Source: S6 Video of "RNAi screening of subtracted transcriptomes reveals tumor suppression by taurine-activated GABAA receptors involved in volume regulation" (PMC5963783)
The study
The authors screen shRNA libraries in mouse embryonic fibroblasts (MEFs) for genes that affect growth without anchorage, and test what taurine and GABA A receptors do to cell volume, cell shape and proliferation.

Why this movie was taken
It is one of a set of time-lapse recordings of MEFs under different genotypes and drug treatments. The cells here are attached DKO MEFs (lacking pRb and p107) that also express oncogenic RAS V12, treated with taurine (500 μM in the figure legend; the Methods print 500 mM). Cells were plated on poly-D-lysine-coated glass and loaded with calcein-AM, a green fluorescent dye that fills the cytosol. They were kept in a recording chamber under continuous perfusion with isosmotic saline. Single field, one green channel. The Methods give one image every 25 s; no clock or scale bar is visible in the frames supplied, and the moment taurine arrives is not stated.

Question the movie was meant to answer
Do the shape of attached DKO RAS V12 cells and the distribution of the cytosolic dye change during taurine treatment, and if so, how, when and where?

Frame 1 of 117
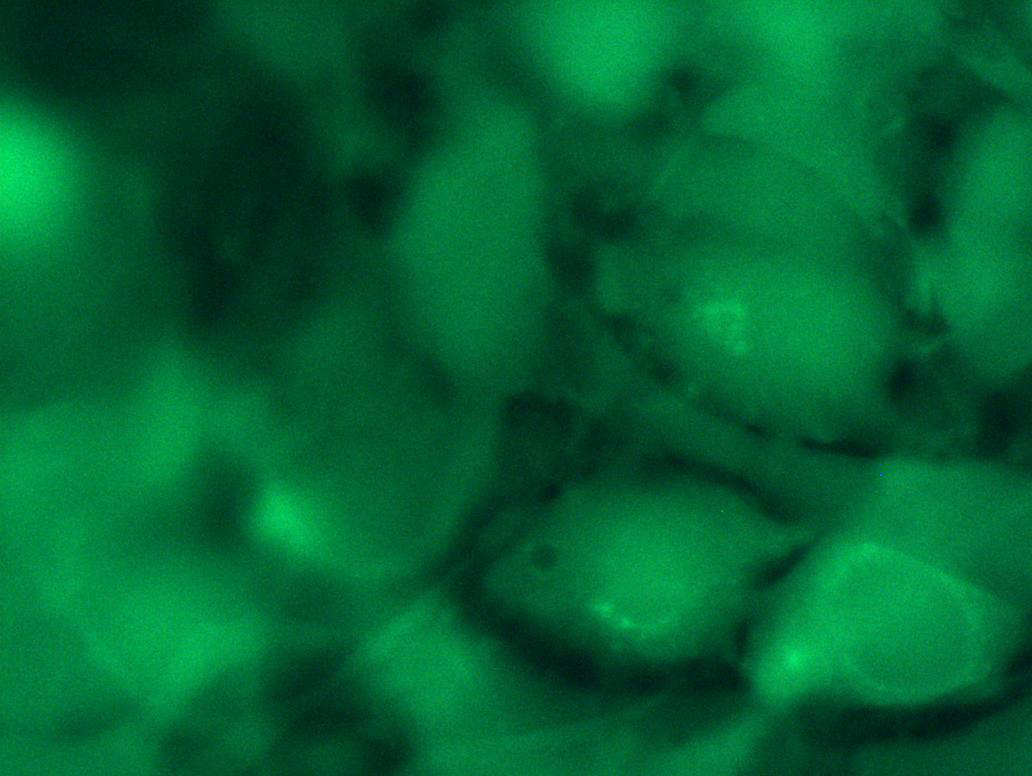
These fibroblasts are attached and intact: each has cleaved calcein-AM with its own esterases and kept the charged product behind an unbroken plasma membrane. Loss of pRb and p107 weakens the brake on S-phase entry and RAS V12 adds constant growth signalling, which fits the crowded, overlapping layer here, with thicker or higher cells blurred above the focal plane.

The sharpest cells are spindle-shaped to polygonal, with smooth outlines and tapered ends reaching toward neighbours across narrow dye-poor gaps. I see no clear blebs. In one cell a brighter rim traces the nucleus, and bright granules sit beside the nucleus in others, probably dye held in endomembranes such as Golgi or lysosomes. A small round dye-free spot in one cell is probably a vacuole.

Cell shape depends on adhesion, cortical actomyosin tension and volume, the last set by ions, osmolytes and the water that follows them. Taurine could act here in two ways: as an osmolyte taken up by its transporter, or as an agonist of GABA A receptors, whose chloride channels can move chloride either way depending on its gradient. Calcein may report swelling or shrinkage by dilution or concentration, though focus and bleaching also alter brightness. Whether taurine has arrived is unknown, so I treat this as the starting state.

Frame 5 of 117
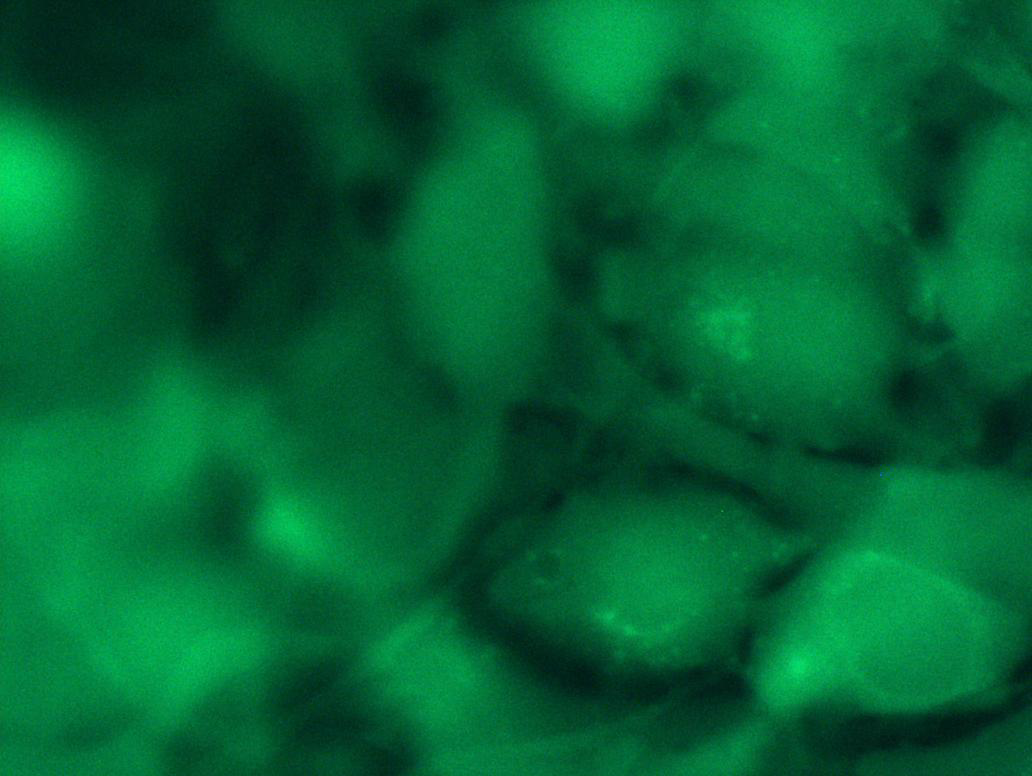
The fibroblasts hold their shape over these roughly 100 s. The spindle-shaped cell and its neighbours retain their outlines, tapered contacts and dye-poor gaps, with no blebs, rounding or sudden loss of calcein. Adhesion and cortical tension therefore seem steady, with no sign yet of a large volume change. Calcein does dim by about a tenth over the thick middle of the spindle cell and a little less in the cell above, while the bright neighbour and the pale cell keep theirs. Bleaching should affect all of them, so a shift of the focal plane away from the thickest cytosol is the simplest reason.

The fine structure changes too. Small bright granules come into view gradually toward the tapered tip and lower edge of the spindle cell, and along the lower border of the cell above it, while the perinuclear cluster stays in place. These are probably endosomes or lysosomes holding dye. Vesicle traffic could bring them there, but the vacuole loses about half its contrast and the neighbour's nuclear rim softens over the same frames, so a slight focus shift, perhaps toward the cells' undersides, explains all of this more simply. I would not yet read this as calcein redistribution or a taurine response.

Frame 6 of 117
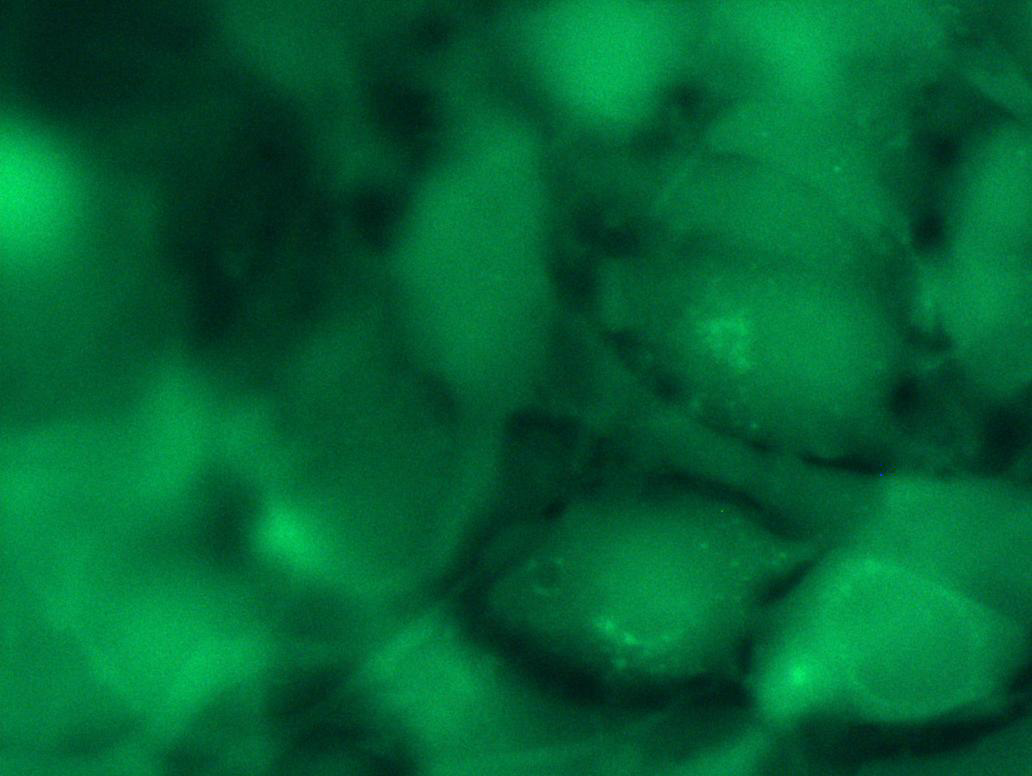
The fibroblasts keep their volume, shape and dye over this 25 s step, with no measurable response to taurine. Cells and organelles shift together, about four times further than in each of the preceding steps, including the spindle cell's granules, the neighbour's nuclear outline and the perinuclear cluster in the cell above. That points to a movement of the field, not migration or contraction. The spindle cell's outline, tapered tip and surrounding gaps keep their proportions, so adhesion and cortical tension still appear balanced, and no swelling, shrinkage or blebbing is visible.

In the spindle cell, granules near the tip and along the lower edge sharpen further in the same step. The vacuole's edge looks a little crisper, with small bright granules beside it, but its lumen is no darker than before. Meanwhile the neighbour's nuclear rim looks softer. A small focus adjustment with the field shift is the likeliest cause: probable endosomes or lysosomes come into view as the rim moves out. Rapid dye loading into vesicles is possible, but the stable cytosolic calcein gives no support for it.

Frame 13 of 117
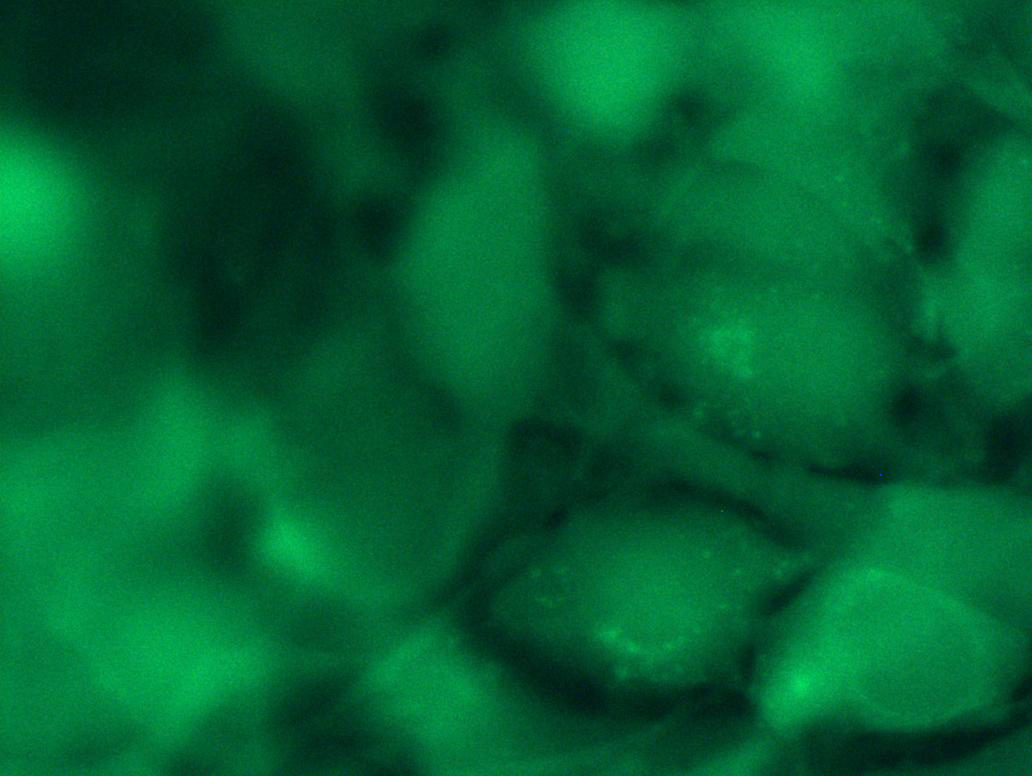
The fibroblasts hold their shape through these roughly 175 s, so volume, adhesion and cortical tension still look balanced, with no visible taurine response. The spindle cell keeps its outline, its tapered contact and the gap separating it from its neighbour. The neighbour's nuclear outline also keeps its size, and no cell blebs, rounds up or abruptly loses calcein, although the cytosol dims by a few to about nine percent depending on the cell, which bleaching and focus could both explain. The cells and their organelles drift together, which again means the field moved rather than the cells.

Within the spindle cell, the vacuole's lumen fills in: it starts about 12% darker than the cytosol around it and ends only about 2% darker, while the granules around it stay visible. In the cell above, the perinuclear cluster looks softer. Focus is probably drifting, because granules lose a little contrast in both cells. The lumen, however, loses most of its contrast while its flanking granules lose little, so the vacuole may really be shrinking, flattening or moving to another height. No change in the cell's outline goes with it.

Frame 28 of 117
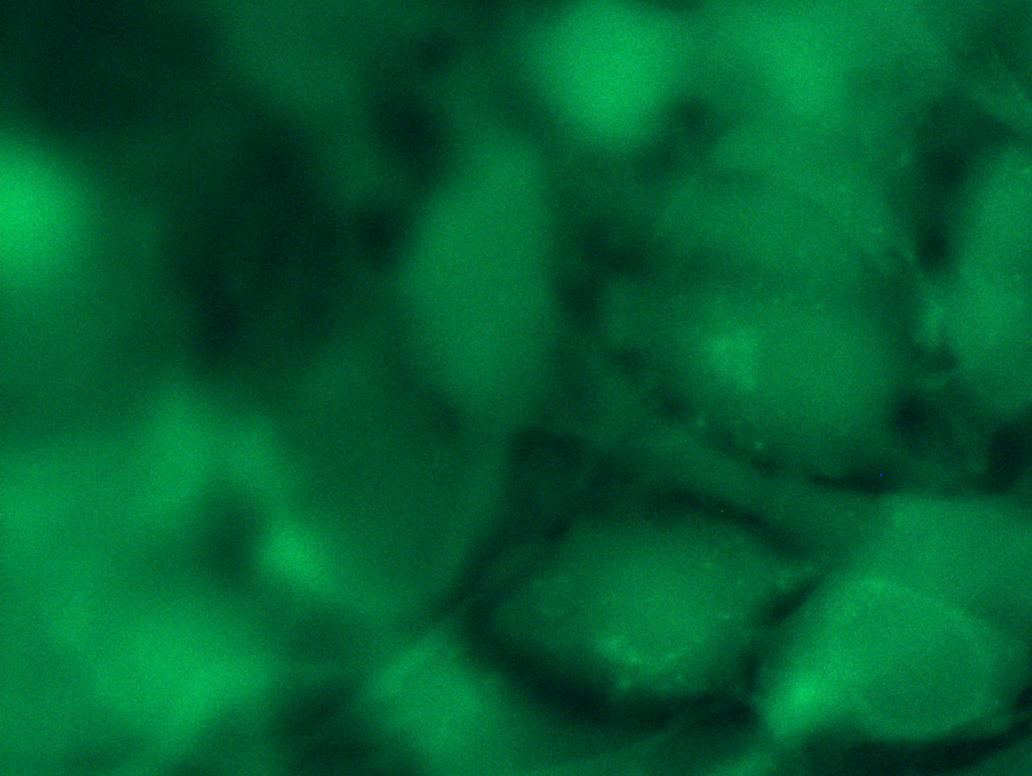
The fibroblasts remain spread and dye-filled after another 6 min or so, with no clear shape response to taurine. The spindle cell keeps its outline, its tapered contact and the gaps around it, apart from a small drift shared by the whole field. No cell blebs, rounds up or suddenly loses calcein, so adhesion and membrane integrity appear intact.

The spindle cell's vacuole is no longer visible: early in this interval its lumen becomes as bright as the cytosol around it, and then slightly brighter. It may have shrunk or collapsed among the granules that flank it, or left the focal plane. The granules themselves gradually fade, most obviously at the end away from the neighbour, while those along the lower edge stay visible but softer. In the cell above, the perinuclear cluster blurs into a patch and its surrounding granules become sparse. Focus drift best explains this gradual, shared loss of fine detail, perhaps with some bleaching. Vesicles losing dye is possible, but no matching rise in cytosolic calcein supports it. Attached cells can also swell in height without spreading, which would lift organelles out of focus, so steady outlines do not exclude a small volume change.

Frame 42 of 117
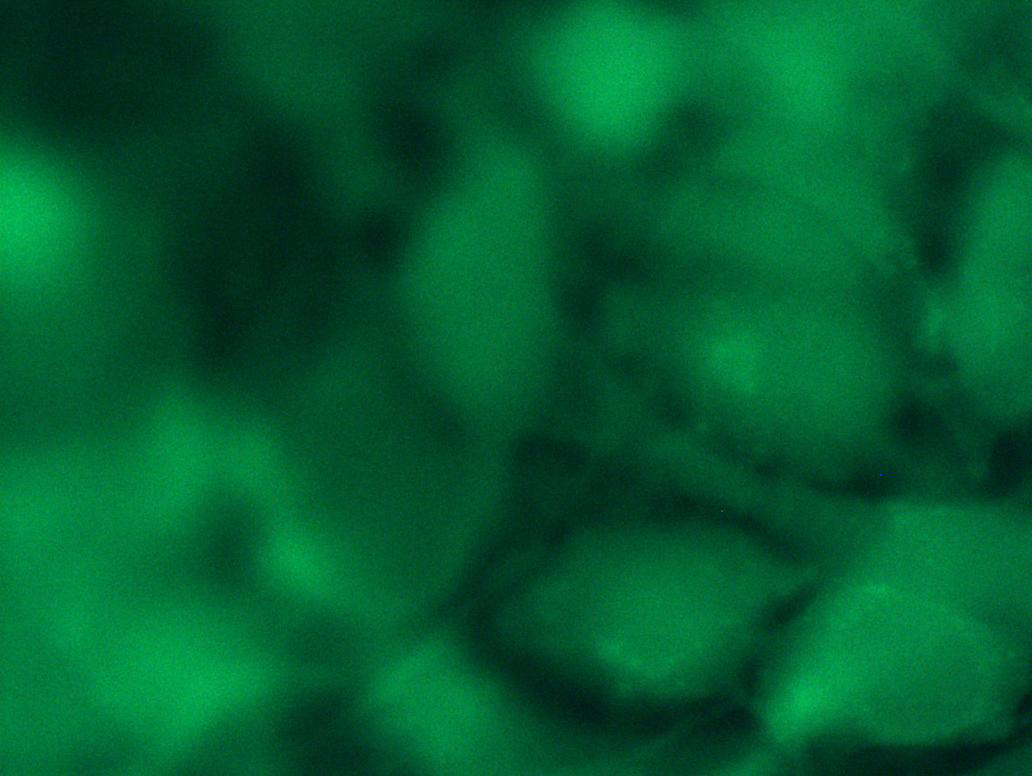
The fibroblasts stay spread and keep their dye through roughly another 6 min, so adhesion and membrane integrity still hold, and no clear shape response to taurine has appeared. The spindle cell keeps its outline and tapered tip beside its neighbour, apart from a slight drift shared with the cells around it, and no cell blebs, rounds up or abruptly loses calcein.

The loss of fine detail continues gradually and now reaches cell borders as well as organelles. Granules in the spindle cell dwindle to a faint group along its lower edge, the perinuclear cluster above becomes a smooth patch, and the neighbour's nuclear rim and the narrow gaps between cells soften. Emptying vesicles would not blur cell edges too, so this strengthens the focus-drift reading. Slow swelling in height could contribute by lifting organelles, but the outlines show no matching sideways expansion, and one focal plane cannot measure height. Modest dimming would fit bleaching or defocus as well as dilution.

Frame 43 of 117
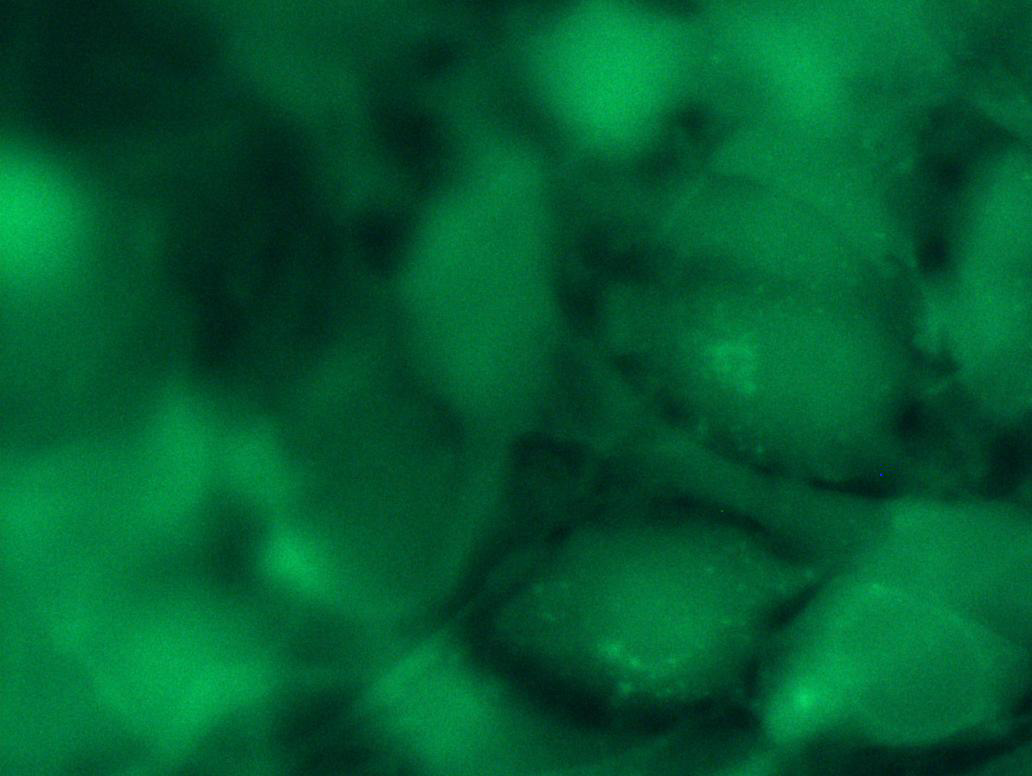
The fibroblasts have kept their granules all along: within one 25 s step the whole set returns. The spindle cell again shows its row along the lower edge, with scattered granules toward both ends. The perinuclear cluster in the cell above resolves from a smooth patch into packed bright spots, and the neighbour's nuclear outline and a compact spot near its tapered end sharpen. Cells would be unlikely to refill endosomes or lysosomes together this fast, at their former sites, so the focus was probably reset. The earlier fading therefore does not show that vesicles lost dye. The vacuole is different: the granules that flanked it come back, but its dark lumen does not, which makes a real shrinkage or collapse more likely than before.

Cell borders and thin processes in the gaps sharpen too, which favours drift of the focal plane over organelles lifted by swelling, though a small height change remains possible. The spindle cell and its neighbour keep their outlines and cytosolic calcein stays much the same, so roughly 17.5 min in, I still see no shape or volume response to taurine.

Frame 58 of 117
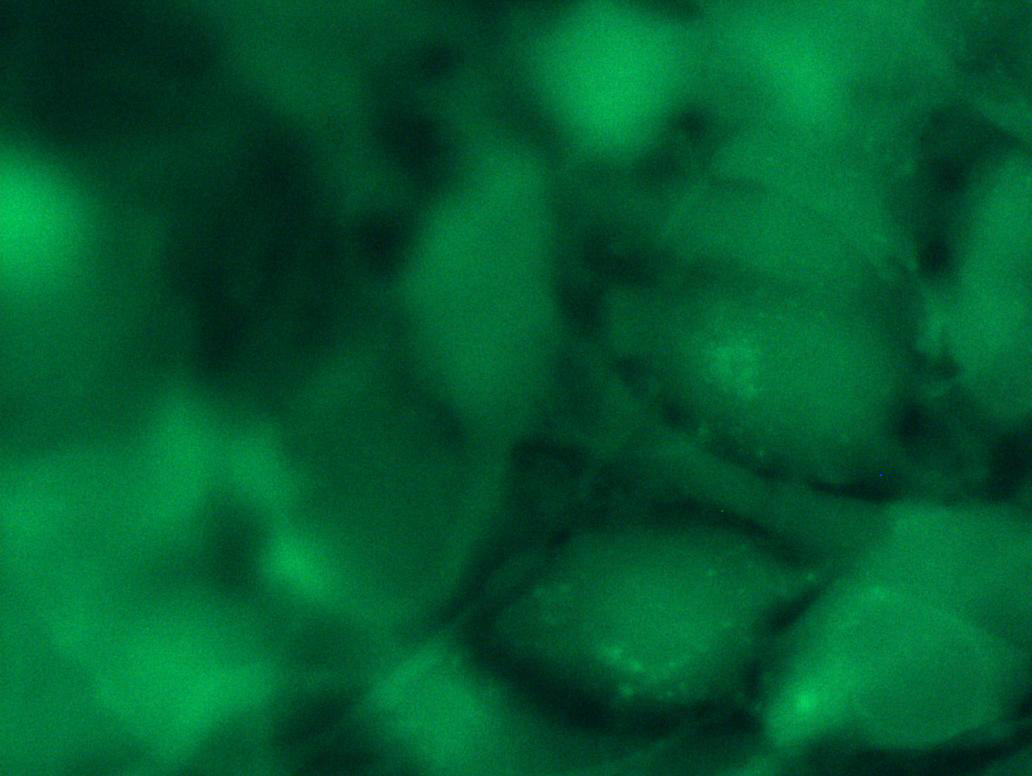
The fibroblasts still hold their shape and their dye after another 6 min or so, about 24 min into the recording, with no visible response to taurine. The spindle cell keeps its outline, its tapered tip and the dye-poor gap beside its neighbour, and the neighbour's nuclear outline keeps its size. No cell blebs, retracts or abruptly loses calcein, so adhesion and the membrane barrier appear intact. Any net osmolyte or chloride movement has been too small to change the outlines, or has been offset by volume regulation, or taurine has not yet arrived.

The spindle cell's granules remain in much the same row along its lower edge, so these probable endosomes or lysosomes show little net transport at this sampling. They soften slightly, as does the perinuclear cluster in the cell above, probably because focus is drifting again after its likely reset. Cytosolic calcein stays nearly steady, which argues against large dilution or leakage, but a small change in cell height would escape this view.

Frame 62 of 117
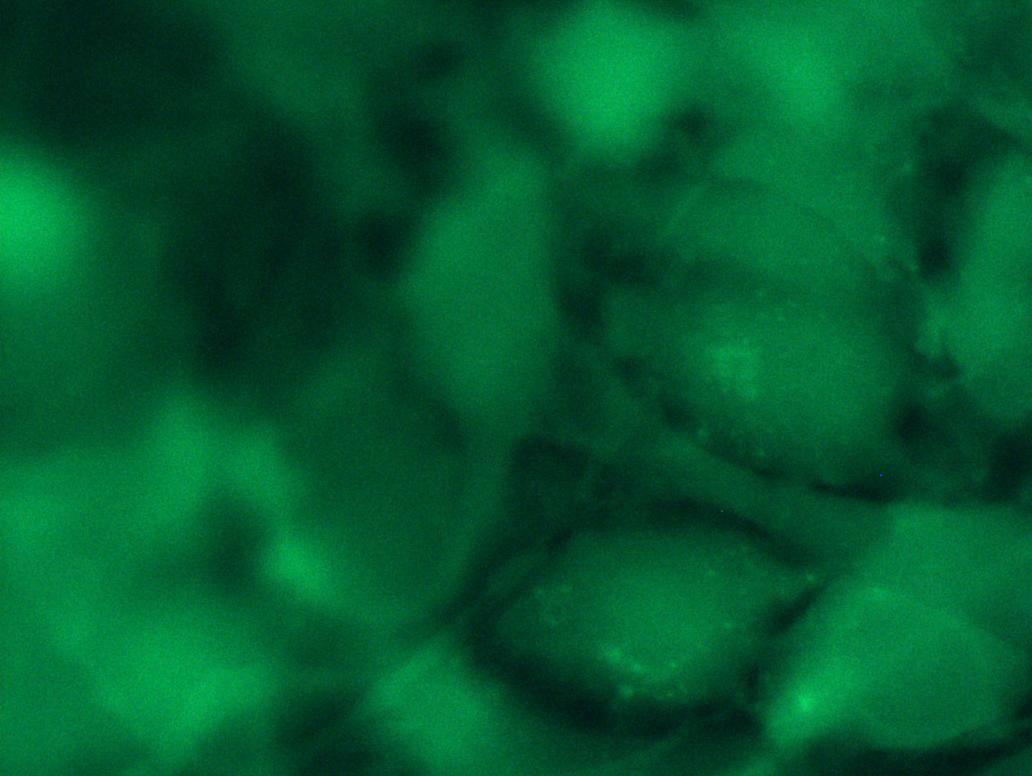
The fibroblasts do not visibly change over these 100 s, about 25 min into the recording. The spindle cell keeps its outline, its tapered contact and the dye-poor gap beside its neighbour, and no cell swells sideways, blebs, retracts or abruptly loses calcein. Adhesion and the membrane barrier still hold, and any taurine uptake or chloride movement has not produced a net volume change large enough to see here.

The granules stay in their row along the spindle cell's lower edge, and the perinuclear cluster above stays in place, so these probable endosomes or lysosomes show no clear net transport. A few granules and the compact spot in the neighbour's tapered end look slightly crisper, within the range of small focus changes, so I would not read this as dye moving into vesicles. Without knowing when taurine arrived, this stability cannot separate a lack of response from a delayed one.

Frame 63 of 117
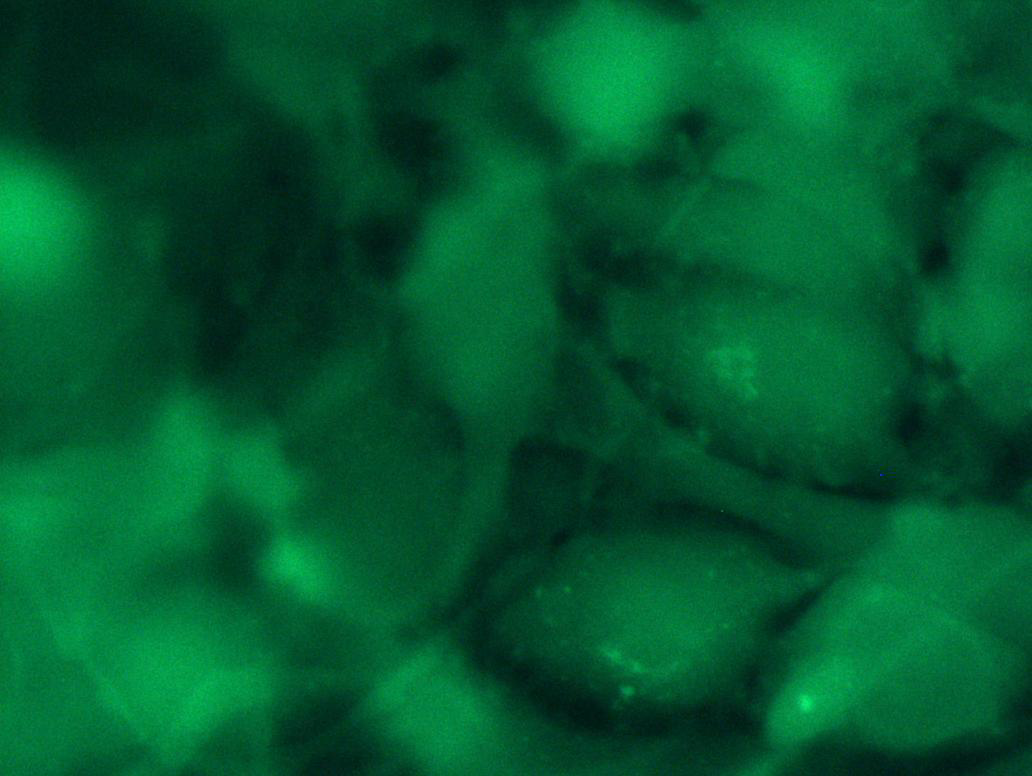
The fibroblasts keep their spread shape and dye across this 25 s step, about 26 min in, and the sudden change in detail probably reflects another focus reset rather than a taurine response. The perinuclear cluster resolves into separate spots and the neighbour's compact spot sharpens. At the same time, thin processes and cell borders appear more clearly in distant parts of the layer, including among the blurred, overlapping cells. Shrinkage or dye transport would be unlikely to sharpen so many cells at once while leaving their outlines in place.

Not every structure sharpens. Granules at the spindle cell's tapered tip and along the lower border of the cell above fade, while those at the spindle cell's far end and part of its lower-edge row stay distinct. These probable endosomes or lysosomes therefore seem to lie at different heights, with the focal plane now perhaps nearer the substrate. A small height change cannot be excluded, but no cell blebs, retracts or clearly loses calcein.

